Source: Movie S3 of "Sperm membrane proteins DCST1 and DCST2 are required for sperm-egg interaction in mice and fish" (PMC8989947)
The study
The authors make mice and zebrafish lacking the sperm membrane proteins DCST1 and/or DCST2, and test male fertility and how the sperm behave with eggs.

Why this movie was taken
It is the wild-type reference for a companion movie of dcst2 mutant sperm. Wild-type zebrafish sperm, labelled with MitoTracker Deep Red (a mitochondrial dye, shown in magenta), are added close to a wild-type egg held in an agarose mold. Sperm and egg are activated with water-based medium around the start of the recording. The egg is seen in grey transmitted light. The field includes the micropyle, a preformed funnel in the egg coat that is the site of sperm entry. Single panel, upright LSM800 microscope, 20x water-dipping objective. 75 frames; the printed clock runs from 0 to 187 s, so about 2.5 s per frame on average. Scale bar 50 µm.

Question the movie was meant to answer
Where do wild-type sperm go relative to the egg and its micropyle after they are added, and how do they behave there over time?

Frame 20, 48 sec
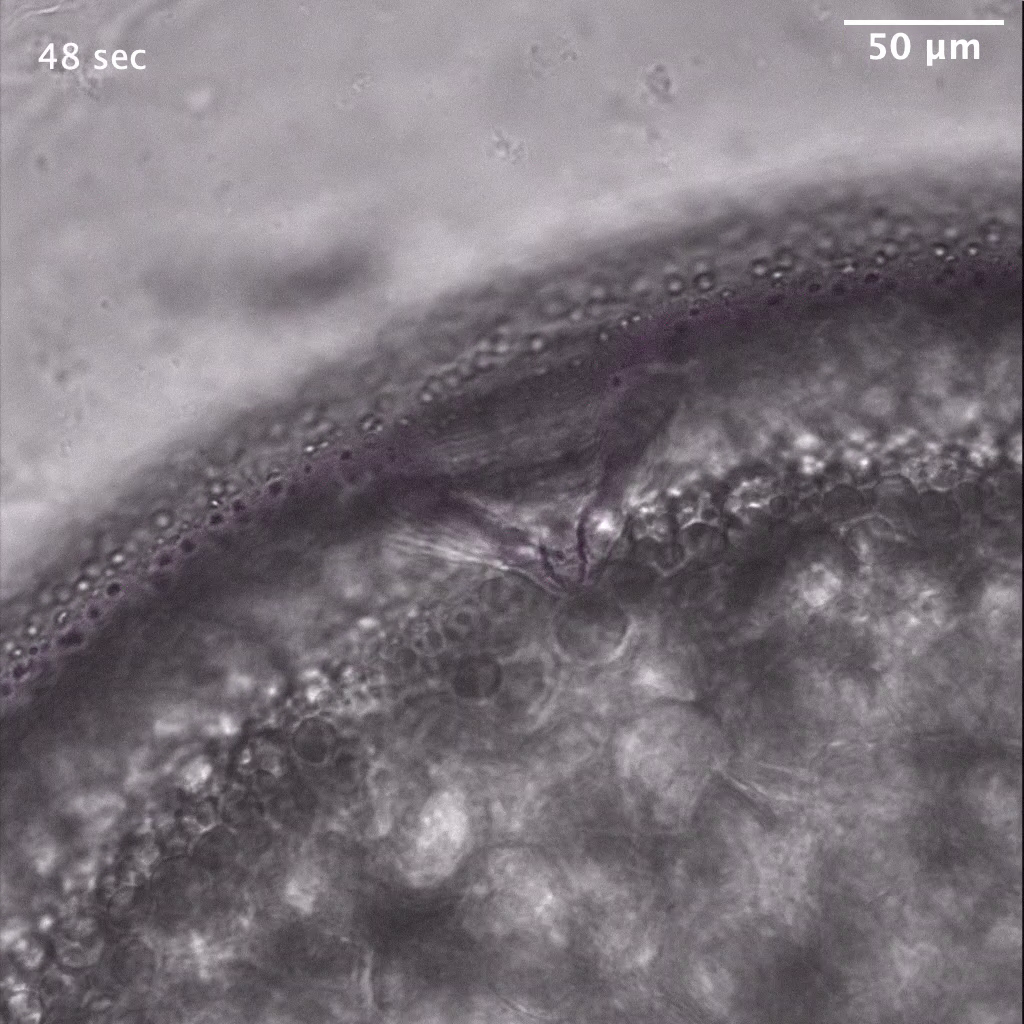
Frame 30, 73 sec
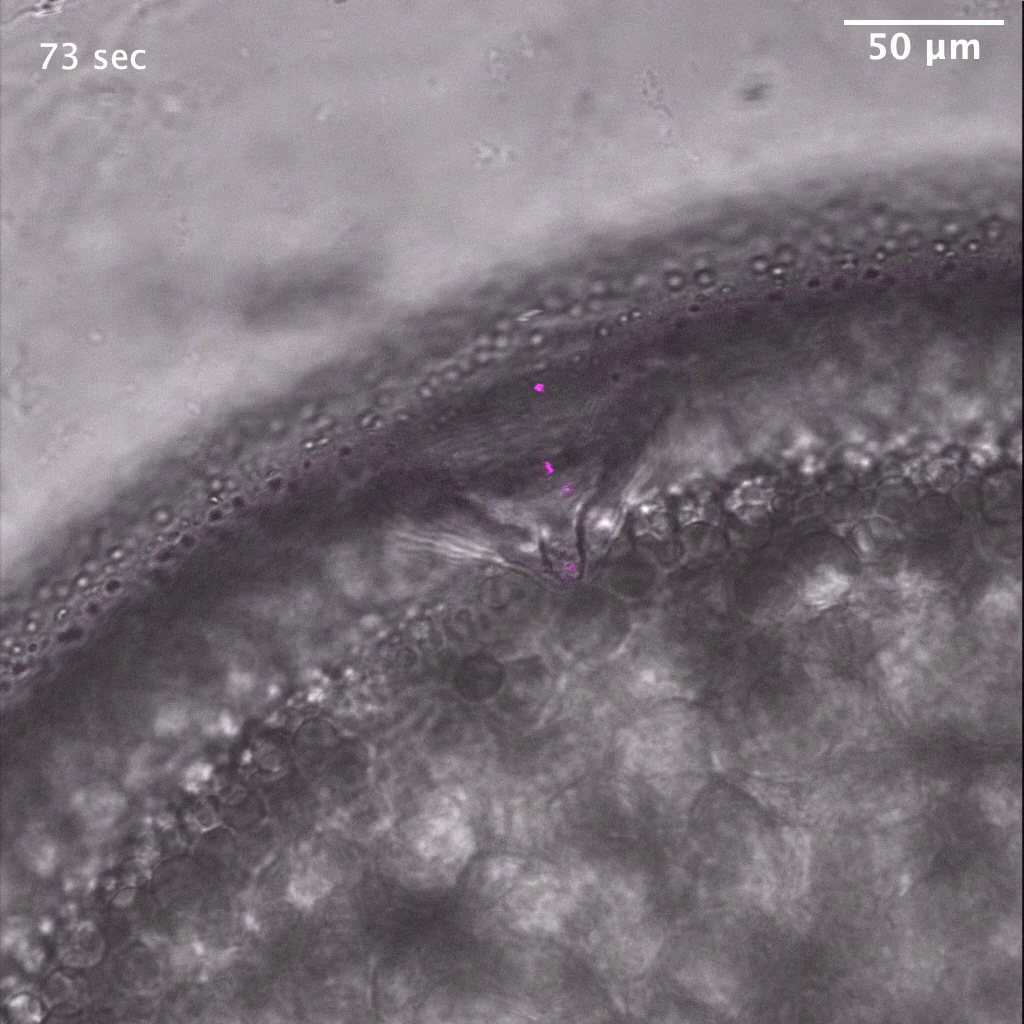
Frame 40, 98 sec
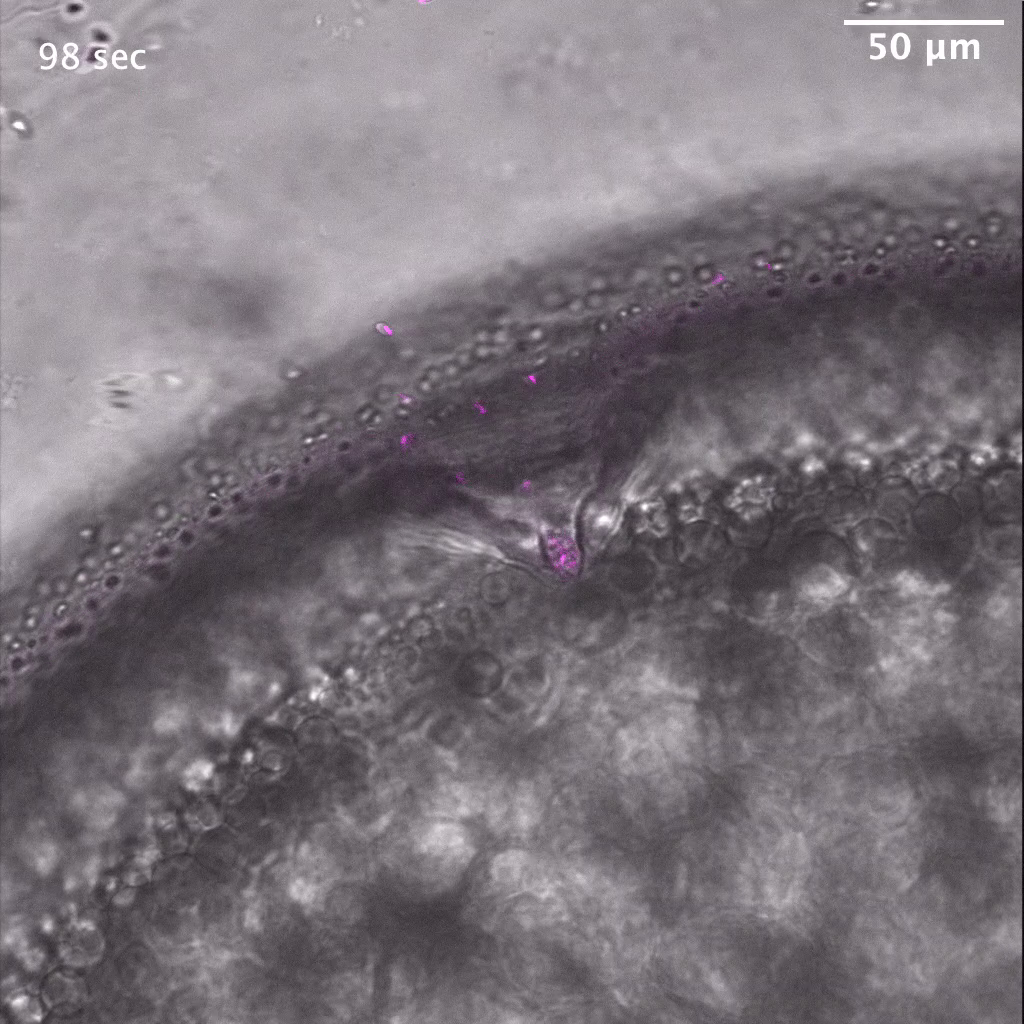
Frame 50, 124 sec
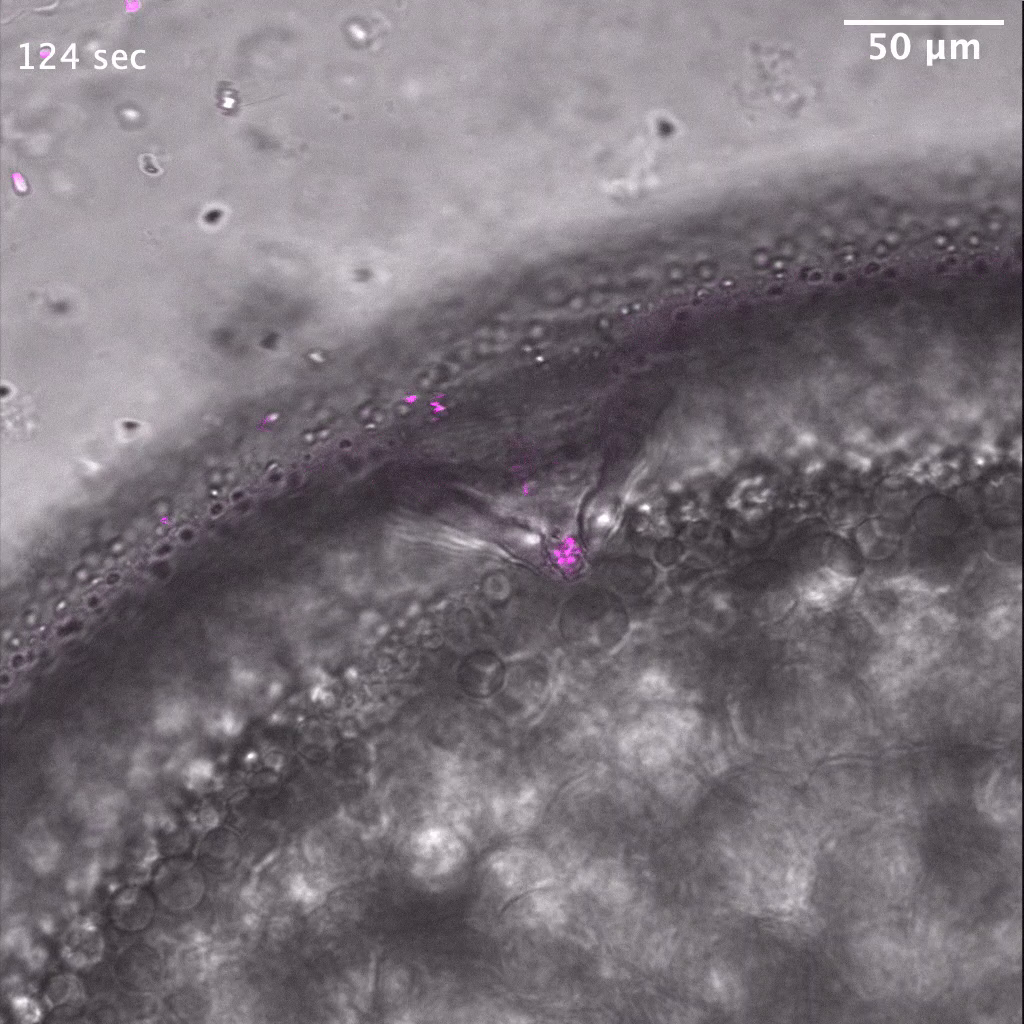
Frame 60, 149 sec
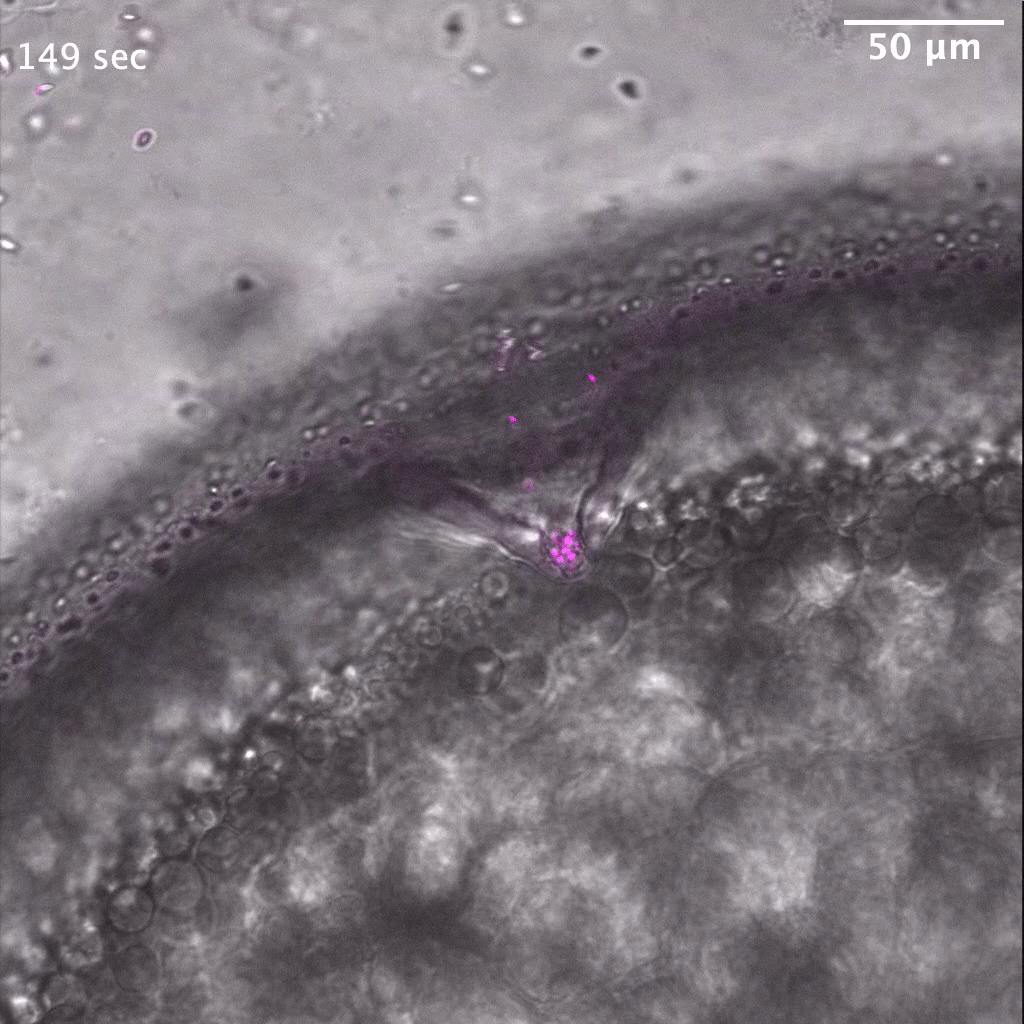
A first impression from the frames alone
The inner micropyle fills fastest when few sperm are about, then slows as sperm in the water become abundant. Seen: at 73-98 s the inner MitoTracker patch goes from a faint spot to about 11 µm long, while only a handful of cells are visible in the water. From about 96 s many more refractile cells appear in the water, yet the patch grows only modestly until about 149 s. Inference: capture per available sperm seems highest early. The narrow end could simply be full, later sperm could be weaker swimmers, or the egg or micropyle could become less attractive or permissive, a possible early barrier to extra sperm. Caveat: the water above is sampled in a single plane, and speckle from moving sperm hides the true count.

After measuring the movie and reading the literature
Micropyle keeps filling; early slowdown depends on measure
In one zebrafish egg the sperm cluster at the bottom of the entry funnel seems to stop growing early only when judged by its faint outline; its brightness keeps rising, so this movie gives no good sign of an early block, though sperm captured per sperm nearby does fall for reasons it cannot identify.

What cannot be tested comes first. This is one wild-type egg seen in one plane. Separating egg from sperm effects needs volumetric counts and fresh sperm added at set times; neither exists here.

A fish egg is entered through one funnel, the micropyle, whose inner canal admits one sperm head. The first reader proposed that it fills fastest while few sperm are about and then slows, perhaps an early barrier.

The length pattern can be reproduced: the faint outline reaches about 14 µm by 93-96 s and stays at 9-15 µm until 149 s. But it depends on the threshold. Measured at 35% of each frame's maximum, mean length keeps rising: 6.6, 8.4, 10.0 and 12.2 µm in successive windows from 98 to 165 s. Summed label more than doubles from 98 to 149 s, and its slope is indistinguishable from the early one (1.13 versus 1.23 units/s, overlapping intervals).

Several results limit this. Slope falls to 0.73 at 149-165 s. The apparent late speed-up relies on frames after a sharpness jump at frame 67, and one funnel wall sharpens through the movie, so some brightening may be optical. Early sperm do move, in 6 of 6 frame pairs compared with brightness-matched late frames, but only until about 88 s; motion does not explain the whole plateau.

What survives of the reader's idea is a ratio. Early accumulation per labelled sperm near the funnel is 2.6 times the later value (interval 1.5-6.1, from 12 and 21 frames), and 3.4-5.8 times per object in the water. Its cause is untested. I favour arrival order and sperm ageing: sperm were pipetted in during imaging and zebrafish sperm swim forward for about 35 s, declining mostly within 30 s. Yet water sperm in this movie show no clear loss of movement.

Funnel fullness at 98 s is unlikely, because the stack lengthened to 18 µm by 159 s and a second cluster formed above. Fullness after 174 s stays open. Nothing here measures entry into the egg.

The one other testable movie, with mutant sperm, shows early rise, then a halt and loss while water sperm increase, but those sperm fail to bind and drift out, as the paper says. It does not repeat the length-signal mismatch.

The paper shows this egg at 0 and 125 s without filling rates. Conclusion: the sharp early slowdown is mostly a thresholded-outline effect, modest slowing remains possible, and a barrier is not supported.

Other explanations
1) Narrow end full (about 15% as main cause at 98-149 s; untested after 174 s). For: low-threshold length flattens, signal flattens after about 174 s. Against: label more than doubles and the stack lengthens from 13.4 to 18.4 µm at 149-159 s, before the frame-67 change.
2) Egg or micropyle becomes less attractive or permissive (about 8%). For: lower capture per nearby sperm; slope falls to 0.73/s at 149-165 s. Against: label keeps accumulating, with 3-6 labelled sperm near the funnel and a second cluster forming higher up from about 156-159 s. Collecting in the funnel does not show entry into the egg.
3) Counting error in supply (contributes, about 60%): detection baseline runs 1-17 by threshold; water view and confocal label sample different depths.
4) Focus or stillness raises brightness (contributes, about 45%): left wall sharpens by a quarter; frame 67 changes globally. If large, true slowing is stronger than I report.
5) Chance: one egg, few early sperm; cannot be excluded.

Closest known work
Nearest: PMC8762341 (passages opened). Same assay, wild-type and spaca6 mutant sperm; wild-type reach the micropyle in 7/9 recordings, mutants in 5/6 in the same time frame; inner canal admits one sperm head. Differs: no filling rate in the passages read. Left as new: only a filling curve from one egg, with a falling per-sperm ratio of unknown cause.
PMC8229466 (passages opened): forward swimming about 35 s, weak beating after 1 min; no capture rate found.
PMC8371167 (passages opened): motility declines largely within 30 s; no micropyle measurement found.
PMC12530800 (passages opened): mouse sperm accumulate through the zebrafish micropyle.
PMC4749565 (passages opened): guidance by surface cues proposed; no filling curve found.
PMC1481549 (not opened): slow stickleback fertilization, listing only.

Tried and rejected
My first claim that late filling is as fast or faster: narrowed, since it needs frames from 67 on. My first claim that sweeping sperm explain the whole plateau: narrowed to before about 88 s. Counting puncta: rejected, they merge. Crop that cut the patch top: redone. Persistence of water cells as a motility test: inconclusive. Drift and duplicates: excluded. The S4 length test failed for memory in a check and was rerun; S4 signal and low-threshold length rise together to 80-90 s, so it does not reproduce the length-signal mismatch. Searches found no measurement of capture per available sperm.

